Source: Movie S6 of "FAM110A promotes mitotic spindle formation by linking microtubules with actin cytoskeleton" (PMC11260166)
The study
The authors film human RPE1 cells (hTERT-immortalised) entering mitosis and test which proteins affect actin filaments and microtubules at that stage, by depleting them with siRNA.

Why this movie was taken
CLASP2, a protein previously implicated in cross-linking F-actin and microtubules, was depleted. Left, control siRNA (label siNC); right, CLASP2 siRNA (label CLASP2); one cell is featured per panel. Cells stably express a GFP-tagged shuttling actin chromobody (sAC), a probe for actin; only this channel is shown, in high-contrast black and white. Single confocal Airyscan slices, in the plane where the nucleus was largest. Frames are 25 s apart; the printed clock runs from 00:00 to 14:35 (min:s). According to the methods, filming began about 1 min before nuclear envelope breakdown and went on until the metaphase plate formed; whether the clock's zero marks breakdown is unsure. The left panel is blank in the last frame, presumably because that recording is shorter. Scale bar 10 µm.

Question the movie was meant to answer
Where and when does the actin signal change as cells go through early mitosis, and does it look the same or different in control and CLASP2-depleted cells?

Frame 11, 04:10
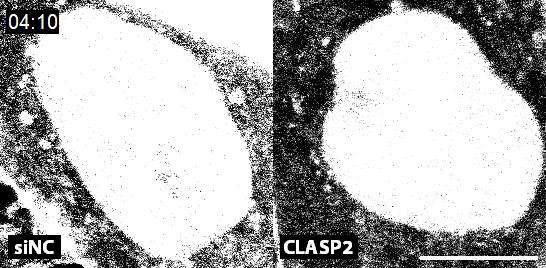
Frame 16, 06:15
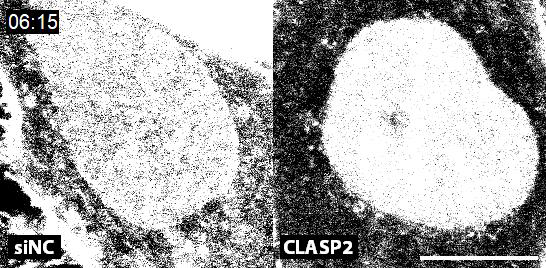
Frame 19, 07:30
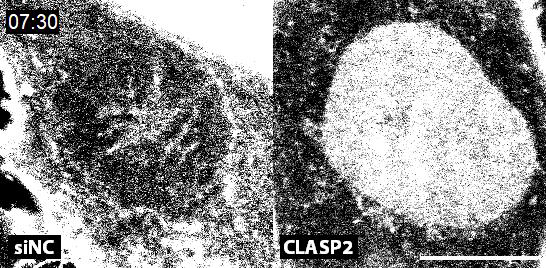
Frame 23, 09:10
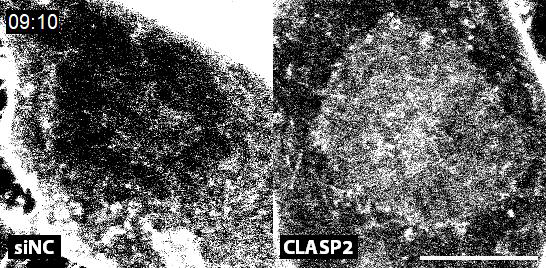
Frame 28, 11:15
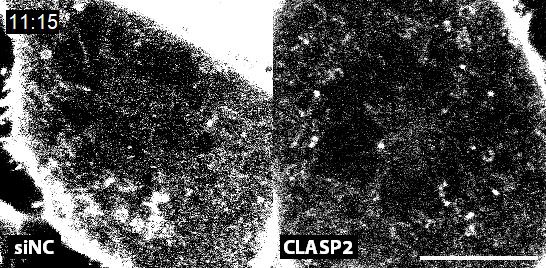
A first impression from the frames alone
Actin signal begins to concentrate inside the nuclear space before the envelope outline is lost. Frames: in the control, faint streaks are hinted at by 06:15 and are more convincing at 06:40. At that time a rim still outlines the nucleus and the interior is still richer in chromobody than the cytoplasm. In the CLASP2-depleted cell, a central region stays richer than the rest of the nucleus from about 07:55-08:20, while the edge is sharp until 08:45. Knowledge: spindle and centrosomal actin in RPE1 is described for prometaphase. Inference: assembly may start as soon as the pores leak, when cytoplasmic nucleators or tubulin can enter, rather than after the envelope opens. The notes date clear strands only from 07:05 and 10:25, so the true onset could be earlier and hidden by the free pool and display saturation.

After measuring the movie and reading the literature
Actin strands may start in a leaking nucleus
In one of the two human cells in this movie, faint streaks matching later actin strands can be traced one frame (25 seconds), perhaps two, before the moment the authors appear to count as nuclear breakdown, when the nucleus is already leaking; chromosomes casting a negative image cannot be ruled out.

When a human cell enters mitosis, its nuclear envelope first leaks and then comes apart. The source paper says spindle actin forms rapidly after breakdown. The first reader suspected an earlier start, while the outline is still visible.

The needed test is missing: no movie here carries a chromatin marker or an inert permeability reporter. So whether early streaks are filaments or gaps between chromosomes cannot be settled.

What is seen is narrow. In 1 of 2 cells, the left one, texture at 06:40 matches the clear strands at 07:05 (0.268, largest null 0.135), with a weaker match at 06:15 (0.188, 0.125) and none before. The centre becomes richer than the periphery between those frames. Three measurements disagree: neither frame matches 07:30, the texture is still dominated by dark patches, and autocorrelation and band-pass variance do not rise before 07:05. In the right cell a central cloud grows, but its texture clearly matches later structure only from 09:10.

By eye, SI Fig. S3B sets breakdown at 07:05 and 09:10 in these cells. The left-cell streaks therefore lead by one frame, perhaps two; the right-cell match does not lead. The rim cannot date breakdown, since perinuclear actin stays on envelope remnants.

Movie S4 has a protein kept out of the nucleus, mCherry-FAM110A. While it is still about 2.5-fold excluded, actin texture matches that of the next two frames (0.53, 0.40), also away from the centrosome. This is one cell. Against it, the texture is dark-skewed until the next frame, actin and mCherry patterns correlate throughout as if chromosomes exclude both, and a centrosome already lies inside the outline, perhaps in an envelope pit. S1 shows a strand in a rimmed nucleus, but at the paper's own time zero. S2, S7 and S8 are ambiguous.

The best account, at about even odds, is that spindle actin becomes visible during the leaky phase. The proposed trigger, leaked-in nucleators or tubulin, is untested. The nearest paper, using the same probe, already describes centrosomal actin protruding into the disassembling nucleus; only the timing refinement would be new.

A firmer result is a caution: by eye, SI Fig. S3B gives these two cells the opposite treatment labels, so control-versus-CLASP2 differences in this movie should not be relied on.

Next: unclipped imaging at 5 s or faster with chromatin, lamin and an inert 70-kDa dye.

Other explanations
1. Negative image of condensing chromosomes. For: dark-skewed texture until frame 18 (left) and frame 4 (S4), correlation between frames before any strands, positive actin-mCherry correlation in S4. Against: match to frames where bright strands are plain, and the centre-over-periphery excess that grows as the free pool falls. About 30% as the whole account of the left cell and S4, 50% for the right-hand cloud.
2. Envelope pit or folds lined by perinuclear actin. For: a dark spot moves in from the nuclear edge to the centre by frames 13-15 in the left cell, roughly 1-2 µm from the later strand centre; S4 has a centrosome inside the outline. Against: S4 matches persist outside the star; in the right cell the dark spot is about 3.5 µm from the cloud. About 25%; can coexist with the main account.
3. The rim misdates breakdown. Perinuclear actomyosin sits on the cytoplasmic face before breakdown and stays on remnants afterwards (PMC6634967), so a visible rim does not prove an intact envelope. Very likely true; it weakens the finding's title.
4. Pixel noise or saturation only: about 5% for left frame 17, about 30% for left frame 16.
5. Edge-inward drainage of free probe: unlikely by inference, since diffusion across a nucleus takes seconds.

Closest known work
- NEAREST: PMC6520610 (opened). Same probe, includes RPE-1: branched centrosomal actin in prometaphase, protruding 'into the disassembling nuclear compartment', individual filaments preceding kinetochore fibres. What is left as new: only timing against permeability, one frame (perhaps two) before the paper's NEB in 1 of 2 cells, and texture while mCherry-FAM110A is still partly excluded in 1 cell.
- PMC6634967 (opened, passages). Actomyosin on the cytoplasmic face of the envelope before NEBD and on remnants after; explains the rim, not internal strands.
- PMC10214854 (opened, passages). Zebrafish embryos: nuclear F-actin probe builds up before NEBD, timed with 155-kDa dextran, and stays near chromosomes just after. Other system, interphase-accumulated actin.
- PMC6545563 (opened, passages). Centrosomal actin through mitosis with an anaphase burst; passages read do not time prophase onset.
- PMC12719554 and PMC6080919 (abstracts only). Prophase nuclear F-actin in early embryos; Arp2/3 patches around chromosomes after NEBD in starfish oocytes.

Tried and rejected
- Short-lag autocorrelation: showed no onset before frame 18 in the left centre, evidence against earlier onset as well as a weak detector; peripheral values were contaminated by the edge.
- Band-pass variance against shuffled pixels: no rise at frames 16-17.
- Automatic segmentation: failed once contrast fell; fixed ellipses used.
- A visible rim as proof of an intact envelope: rejected.
- S1 as support for strands before breakdown: withdrawn, since its strand frame appears to be the paper's time zero.
- Control versus CLASP2 comparison: abandoned because of the label conflict.
- S5 and S9 not opened (limit reached); S1, S2, S7 and S8 judged by eye only.

